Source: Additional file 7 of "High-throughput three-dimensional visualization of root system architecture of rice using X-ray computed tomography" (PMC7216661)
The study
The authors set up X-ray CT scanning and automatic image processing to view the radicle and crown roots of rice in soil without digging them up, for use in repeated scans of the same plant.

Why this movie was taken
It is a test of the process flow over time. Upland rice, cultivar Kinandang Patong, was grown in a pot of calcined clay (20 cm diameter, 25 cm high) for 1 week, then CT scanned daily for 3 weeks (7 to 27 days after sowing; standard scan 10 min). Each volume was median filtered, inverted, edge detected and cropped to a cylinder 18 cm across, away from the pot wall. Single panel, 3-D rendering, greyscale, no stain: brighter means a stronger edge signal. Roots give signal, but so can voids, cracks and water gradients in the soil. Standard voxel size 300 µm; no scale bar or clock seen in the two frames checked. How the 201 frames map onto the daily scans is not stated.

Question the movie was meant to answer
Can the root system of one plant be followed in soil from day to day, and how does it change over the 3 weeks?

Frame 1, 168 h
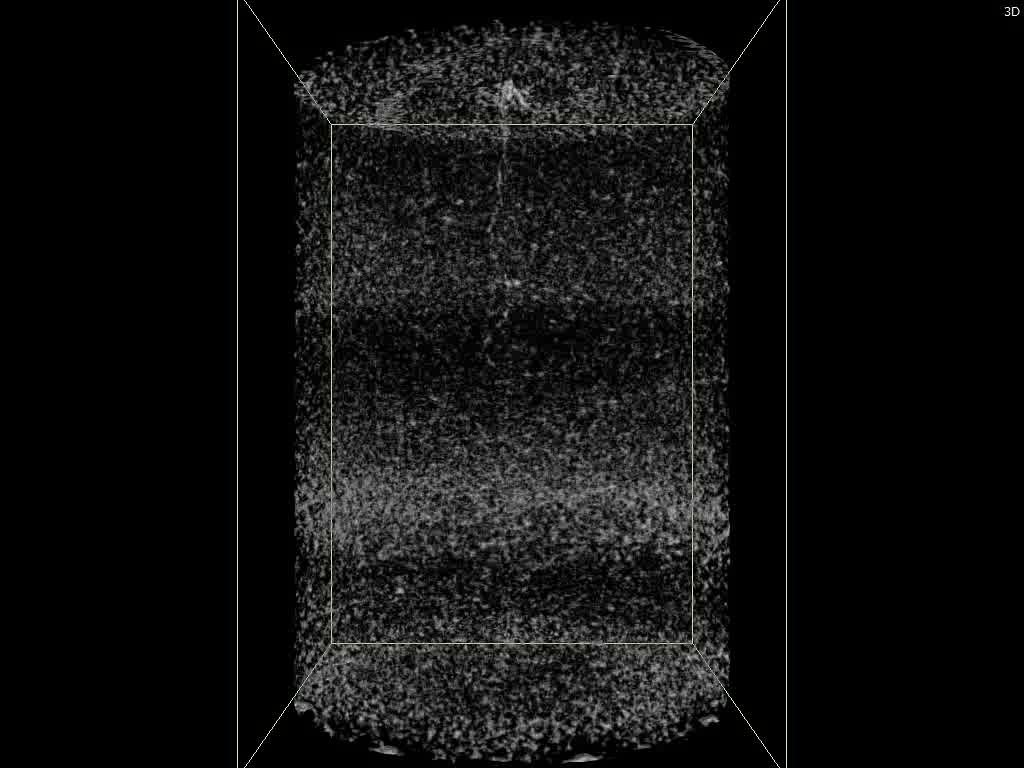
A rice seedling builds its root system in two stages: the radicle emerges from the seed and drives downward first, then crown roots arise from the stem-base nodes and take over most of the anchorage and water and nutrient uptake. Each root lengthens by division and cell expansion just behind its tip. Columella cells in the cap sense gravity and redirect auxin to steer the tip, so each root's growth angle sets how deep the system reaches; Kinandang Patong is known from other work as a deep-rooting cultivar carrying a functional DRO1 allele. Daily scans will test whether individual roots of one plant can be followed as this architecture forms.

At one week the plant seems to rely mainly on a single axis. One thin, nearly vertical root, probably the radicle, runs down from the stem base through roughly the upper fifth of the soil, and broken fragments in line with it suggest that it goes deeper. At the surface, a compact cluster with short diverging arms is probably the seed and stem base with its first crown roots just emerging. Fine laterals cannot be judged at 300 µm voxels. The broad horizontal bands are probably water or packing differences in the clay, not root tissue.

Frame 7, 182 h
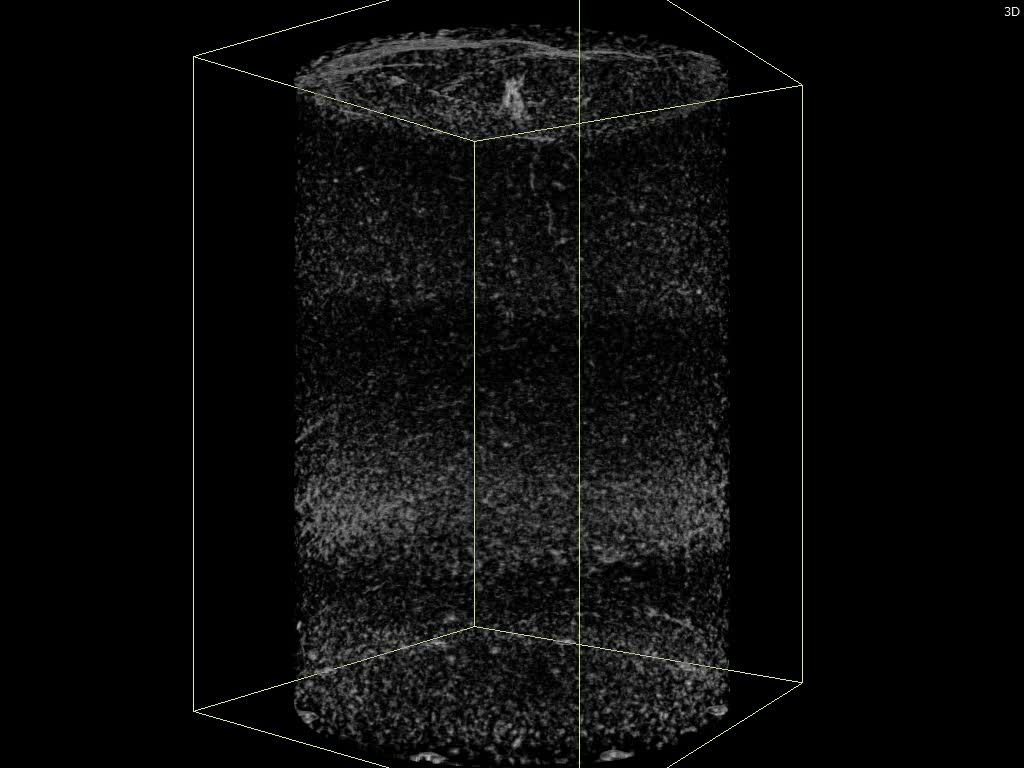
The seedling is probably starting its second stage, as crown roots emerge from the stem-base nodes beside the radicle. The stem-base cluster looks taller and more strongly marked, with limbs spreading downward. By 180 h a faint curved strand arches away from the main axis just below the surface, and part of it persists at 182 h. It could be a young crown root leaving at a shallow angle before gravity steers it down, but a crack in the clay is also possible. The turning viewpoint exaggerates some of this change.

The main root shows no clear gain in depth. Seen from the side it is kinked and broken, perhaps because its tip was deflected around clay particles. The brightest deeper fragment swings away from this root as the view turns, so it was not a continuation of it as I suggested earlier.

The soil speckle fades through much of the pot, probably from water redistribution or blending between daily scans, so thin roots that fade have not necessarily died.

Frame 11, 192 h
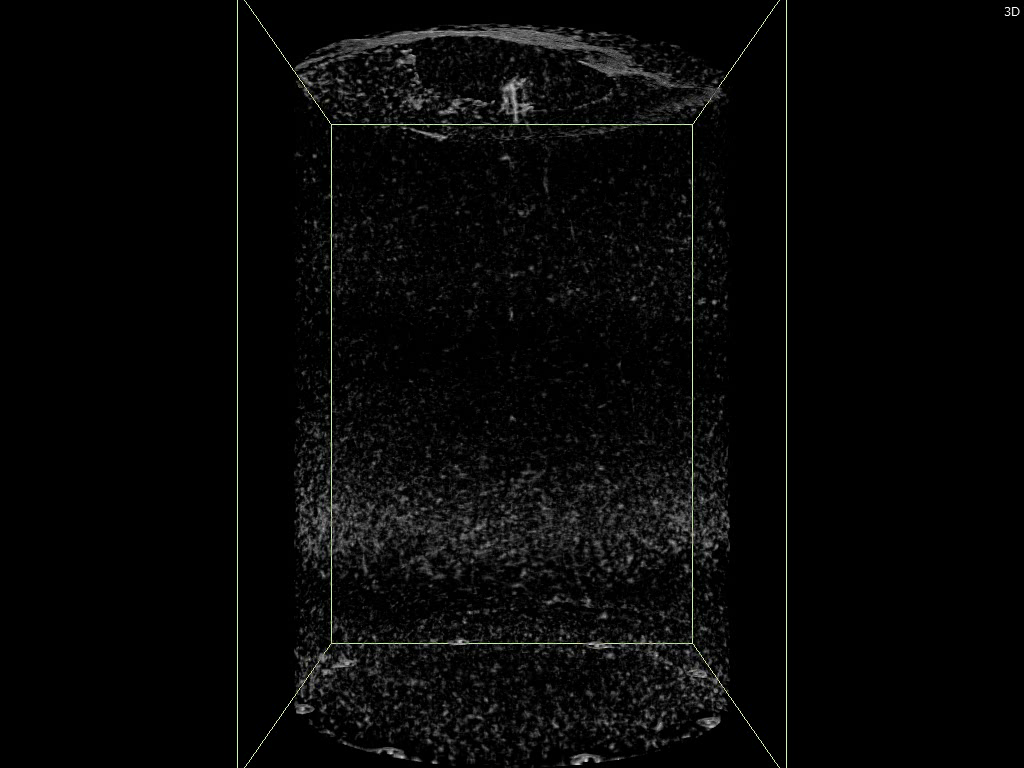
The seedling still appears to be investing at its stem base, where crown roots initiate, while visible deep growth remains modest. The cluster now resolves into several near-parallel upright limbs with side arms, probably leaf sheath and seed with young crown-root bases. The turning view helps separate them, so this alone does not prove new organs.

The thin kinked root persists below the surface, clearest at 187 h and reduced to short segments by 192 h, with no convincing tip advance. The shallow arch I suggested as a crown root cannot be traced separately now, which weakens that reading. Small spots beneath the stem base stay on the axis as the view turns; they could be pieces of a vertical root or an axis-centred CT artefact.

Soil speckle thins further, especially in the upper pot, probably because water contrasts are changing or daily scans are blended. The curved line near the pot floor has no traceable link to the plant, so it is more likely a soil boundary than a deep root.

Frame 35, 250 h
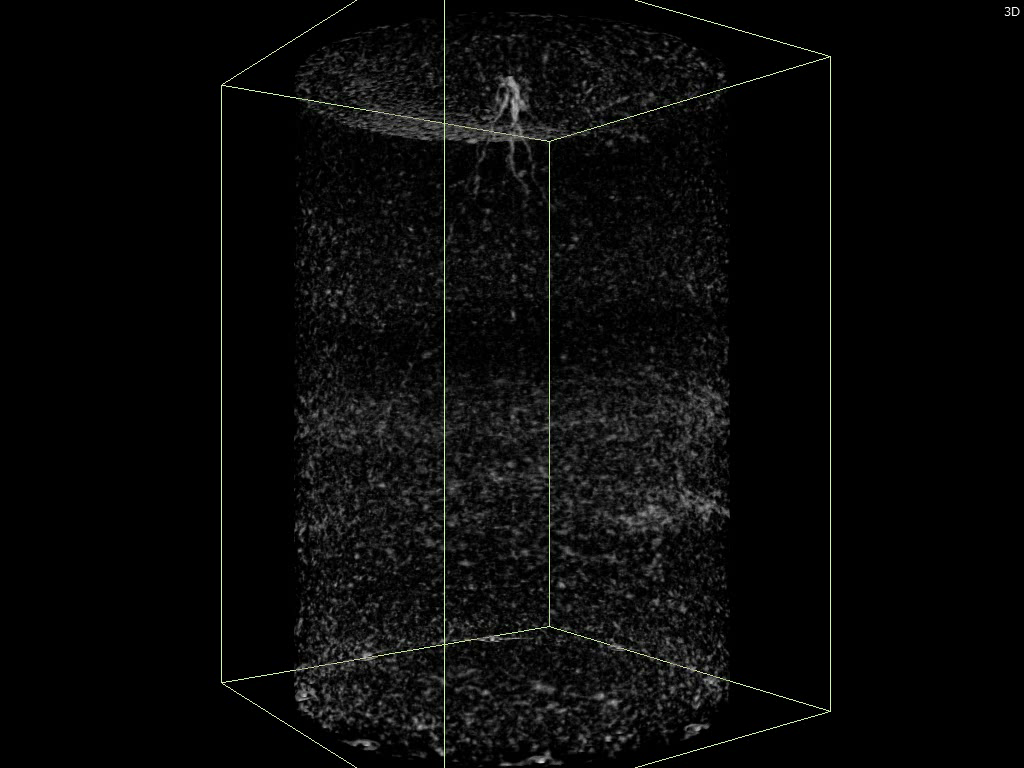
The seedling is now clearly building its crown-root system. By 211 to 221 h the stem-base cluster splays into a tripod of limbs, by 240 h faint strands extend below it, and by 250 h several continuous, probably crown, roots descend through roughly the upper fifth of the soil. Some limbs I read as possible leaf sheath or seed therefore now look like root bases. Tip meristems and the elongation zones behind them presumably drive this advance; the 250 h view is a dissolve between two daily scans, so much of the new length and contrast arrives with the later one.

The roots form a narrow, steep fan, as expected if gravity-directed auxin flow bends them downward early; this fits a deep-rooting cultivar but does not test DRO1. Their wavy paths probably reflect deflection by clay particles. The thin axis seen at 168 h, probably the radicle, stays traceable on its old course at 228 h and in pieces at 240 h, without a deeper end, so its growth may already have slowed. In a later study of daily scans of this cultivar, one root was already full length at day 7 (PMC9733169).

Soil signal spreads through the lower half at 250 h without traceable roots, probably from water redistribution. The axial spot at mid-depth has not moved since 192 h, favouring a CT artefact.

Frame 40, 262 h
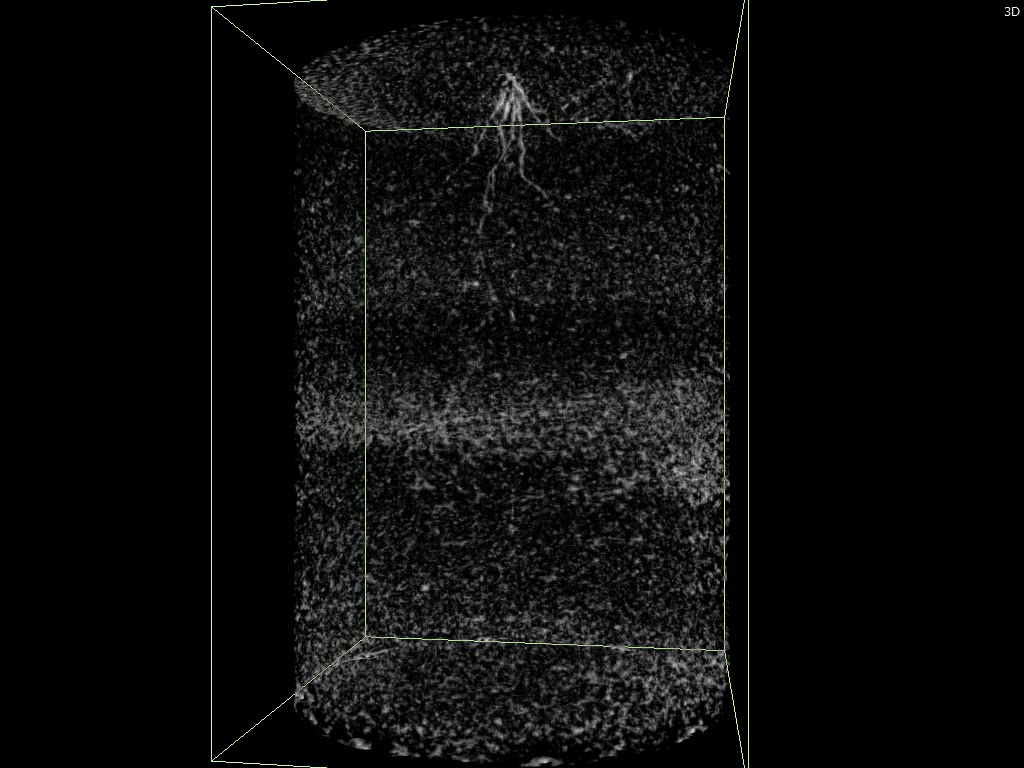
The crown-root system now shows its first layout: at least six roots radiate from the stem base. In rice, auxin acting through CRL1 is known from other work to start crown-root primordia in stem-base tissue next to the vascular cylinder; successive sets of these probably supply the extra axes. The turning view separates overlapping roots from 257 h, so not all are new. The added length since 250 h is not measured growth over these 12 h, because both times belong to the same dissolve between two daily scans. The two main outer crown roots are by now about 4 cm long and end at about a sixth of the soil depth.

The deepest continuous strand, ending just over a fifth of the way down, runs on the course of the thin axis present since 168 h. It is therefore probably the radicle, still deeper than the crown roots that are replacing it, and not a crown root that has just advanced.

My "narrow" fan at 250 h was partly a matter of viewing angle: some outer roots leave at shallow angles while central ones stay steep, spreading uptake across both topsoil and depth.

A faint beaded trail below the longest strand lies in line with it and may be its thinner distal part, or aligned soil speckle. The soil band at mid-depth sharpens while the clay beneath it fades, probably a moisture change rather than roots.

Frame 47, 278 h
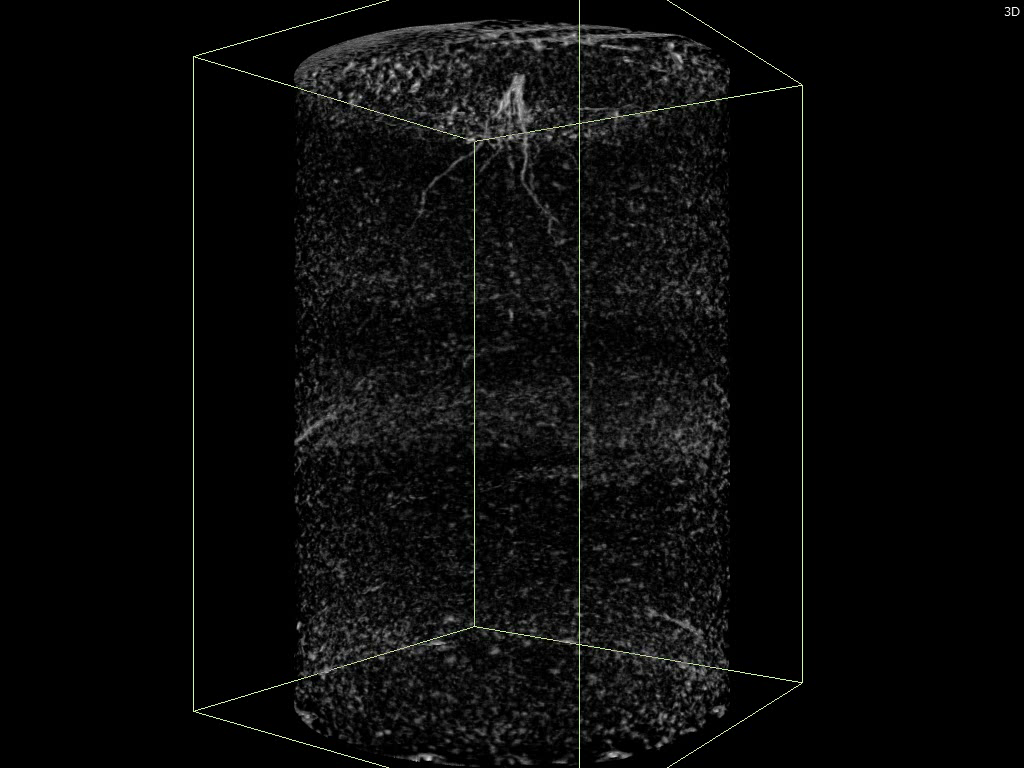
The crown-root system is deepening steadily, although no single view makes this obvious. The turning view shows two outer roots well apart. One leaves the stem base at a shallow angle, runs outward and then bends steeply down; the other descends before angling outward. The first has lengthened by roughly a centimetre since the scan that dominated 262 h and now ends near a fifth of the soil depth, so its meristem and elongation zone are working at a pace normal for rice. Its path fits a growth angle set at emergence, with gravity-driven auxin redistribution later steering the tip down, although clay particles could also deflect it. Together they open a wider volume of soil to uptake.

The deepest limit looks unchanged, at just over a fifth, because the thin axis that set it, probably the radicle, holds its end while the crown roots catch up with it. That would be the handover from radicle to crown roots in progress.

The central roots fade below the surface by 278 h, more likely from falling contrast than death, because soil signal weakens alongside them through mid-depth. Signal strengthens in the surface layer, perhaps from watering or drying. Streaks near the pot's edge and floor have no link to the plant.

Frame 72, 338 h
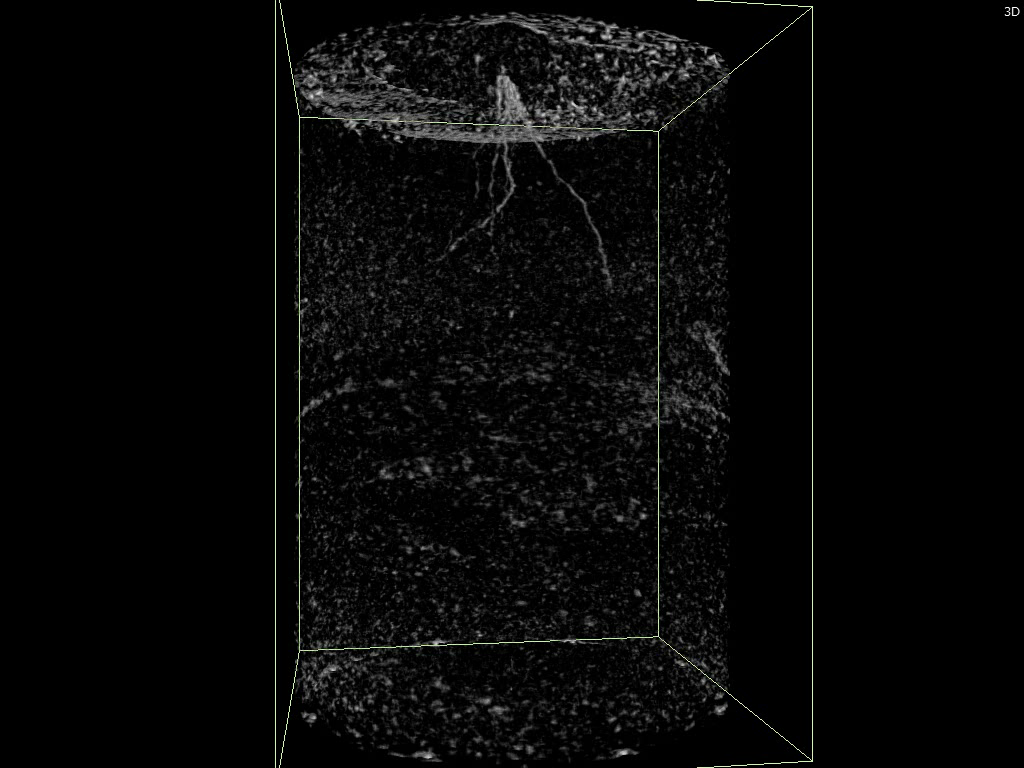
The crown-root system keeps extending, exploring soil both outward and down. From 319 h a long outer root is clearly traceable, and by 338 h it ends at nearly a third of the soil depth, compared with about a fifth at 278 h. It has lengthened by roughly 1.2 to 1.5 cm a day, a second outer root by somewhat more, and cell division and expansion behind the tips presumably drive this. The fading upper soil signal helps reveal them but does not create the gain.

The first root leaves at a shallow angle and then turns steeply down, while the second descends before kinking outward. They are the two outer roots seen at 278 h, now viewed from roughly the opposite side, so individual roots can be followed across days by their preserved bends. They are now both deeper than the thin axis of the first week ever appeared, so crown roots have taken over the exploration of depth.

Several shorter, steeper roots remain between them, perhaps younger or simply fainter. The mid-depth axial spot stays fixed through the turn, strengthening the artefact reading. Deeper patches have no link to roots and probably reflect soil moisture or packing.

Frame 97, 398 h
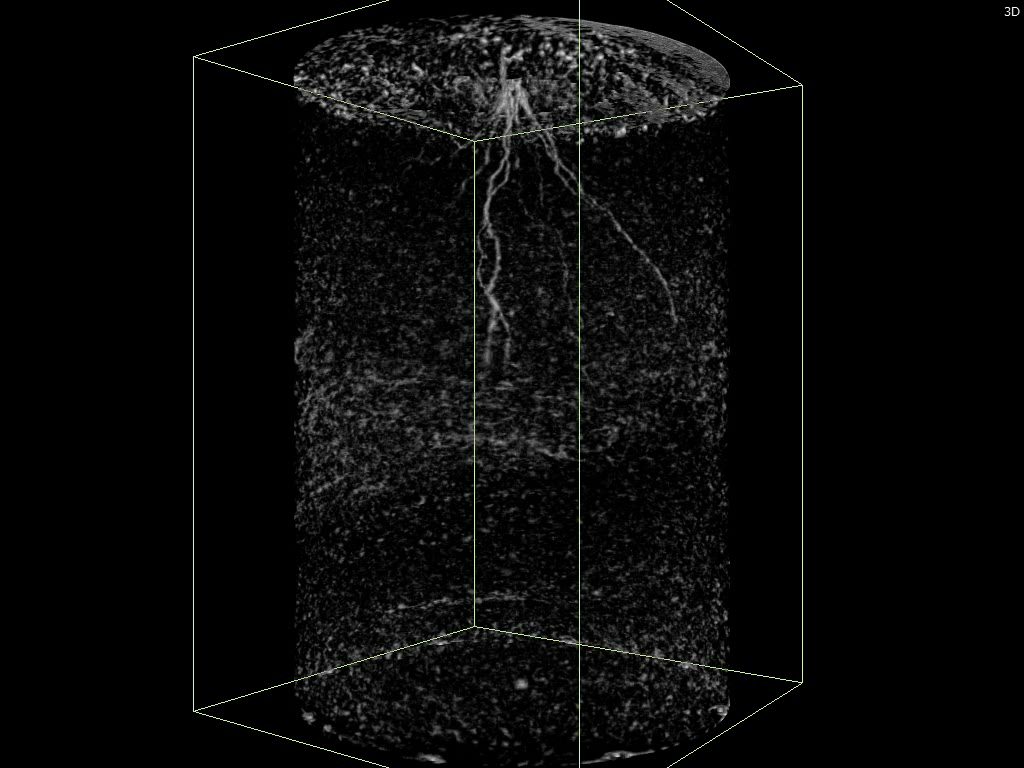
The crown-root system is now deepening on several axes at once. At 338 h one root led at nearly a third of the soil depth; by 389 h at least two outer roots, well apart in the turning view, reach roughly two-fifths, and by 398 h the longest strands end just short of half. These roots lengthen by roughly 1.5 to 2 cm a day. They lean toward the viewer at the end, but above mid-pot this makes a root look shallower, so the gain is real. Meristems behind several tips are therefore probably active in parallel, fed by sugar from the growing shoot.

Most of these roots leave at an angle and run obliquely outward, and some tips then steepen, as gravity-driven auxin redistribution would predict. The two strands that appear to twine at 398 h are probably separate roots overlapping in projection. Thin strands remain between the long axes, and short shallow ones near the stem base may be younger crown roots.

The upright strand above the stem base at 398 h is probably shoot base. The band below the tips has no clear link to roots and is probably moisture or packing.

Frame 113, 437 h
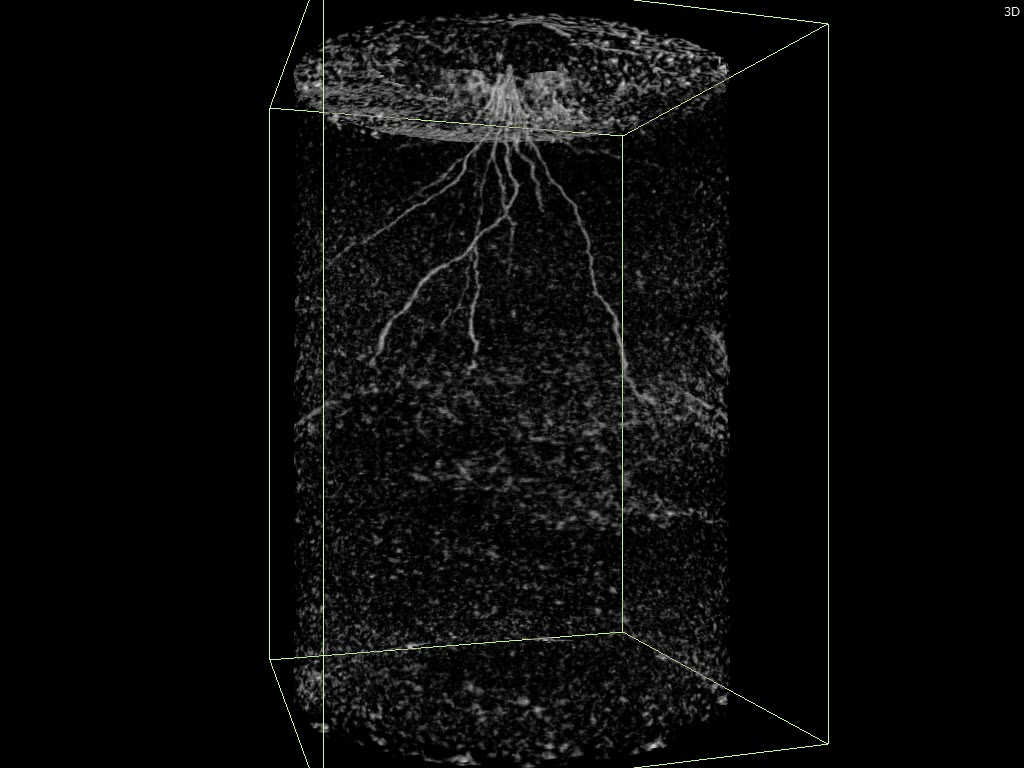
The crown-root system now spreads widely as it reaches the middle of the soil. The two strands that seemed to twine at 398 h separate at once as the view turns, confirming that they were independent roots. One of the longest ends at or just past half the soil depth from 418 h onward, continuing the deepening seen at 398 h. Another outer root, probably the one ending near two-fifths at 410 h, reaches almost half by 437 h, so elongation continues on several axes.

Long roots reach the side of the scanned cylinder from 418 h. A third long axis already ends close to that side, a little above half depth, and stays there. Some apparent ends may therefore be exits from the cropped volume, not tips.

More root bases crowd the stem base, and thinner roots extend between the main axes, probably younger crown roots filling the interior. The fork at 437 h could be a lateral or crossing roots. The diffuse patches flanking the base may be disturbed or wetted clay.

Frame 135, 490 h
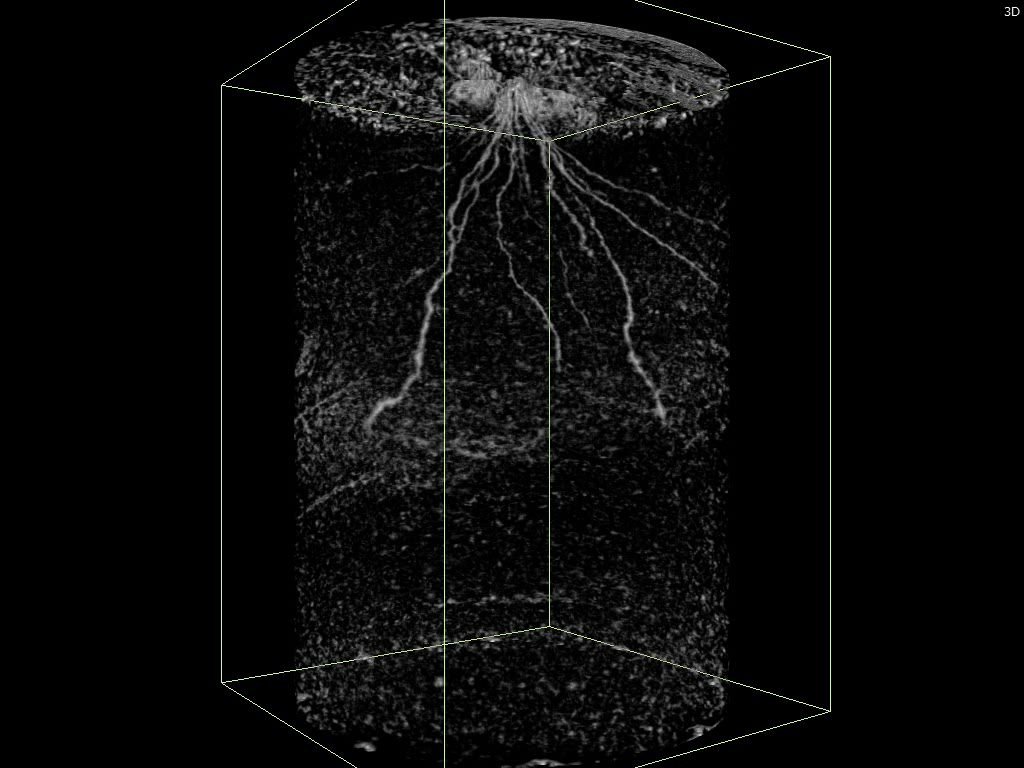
The crown-root system is now filling out while its deep advance slows. The deepest root, just past half the soil depth, lengthens by only about half a centimetre a day, against 1.5 to 2 before, and much of that runs sideways. A second deep root, almost at half depth at 437 h, moves on to reach the side of the scanned cylinder just past half by about 456 h and then keeps the same end, so its tip has probably left the crop. The thin root that reaches beyond two-fifths by 490 h is not new: it is one of the two oldest long axes, seen on the far side, already ending near that side. Other, shorter axes between them are probably younger crown roots, though weaker soil signal helps reveal them. Two roots at shallow angles reach the side of the scanned cylinder, so the plant keeps exploring topsoil too.

The deepest root bends sharply sideways near its end, close to the persistent mid-depth soil band. A packing or moisture boundary may be deflecting and slowing the tip, but lost contrast there could also hide thin distal growth.

The 437 h fork was probably a crossing, since two strands can be followed separately to the stem base by 446 h. The broader distal stretches probably reflect perspective, overlap or contrast, because rice roots lack a cambium for secondary thickening.

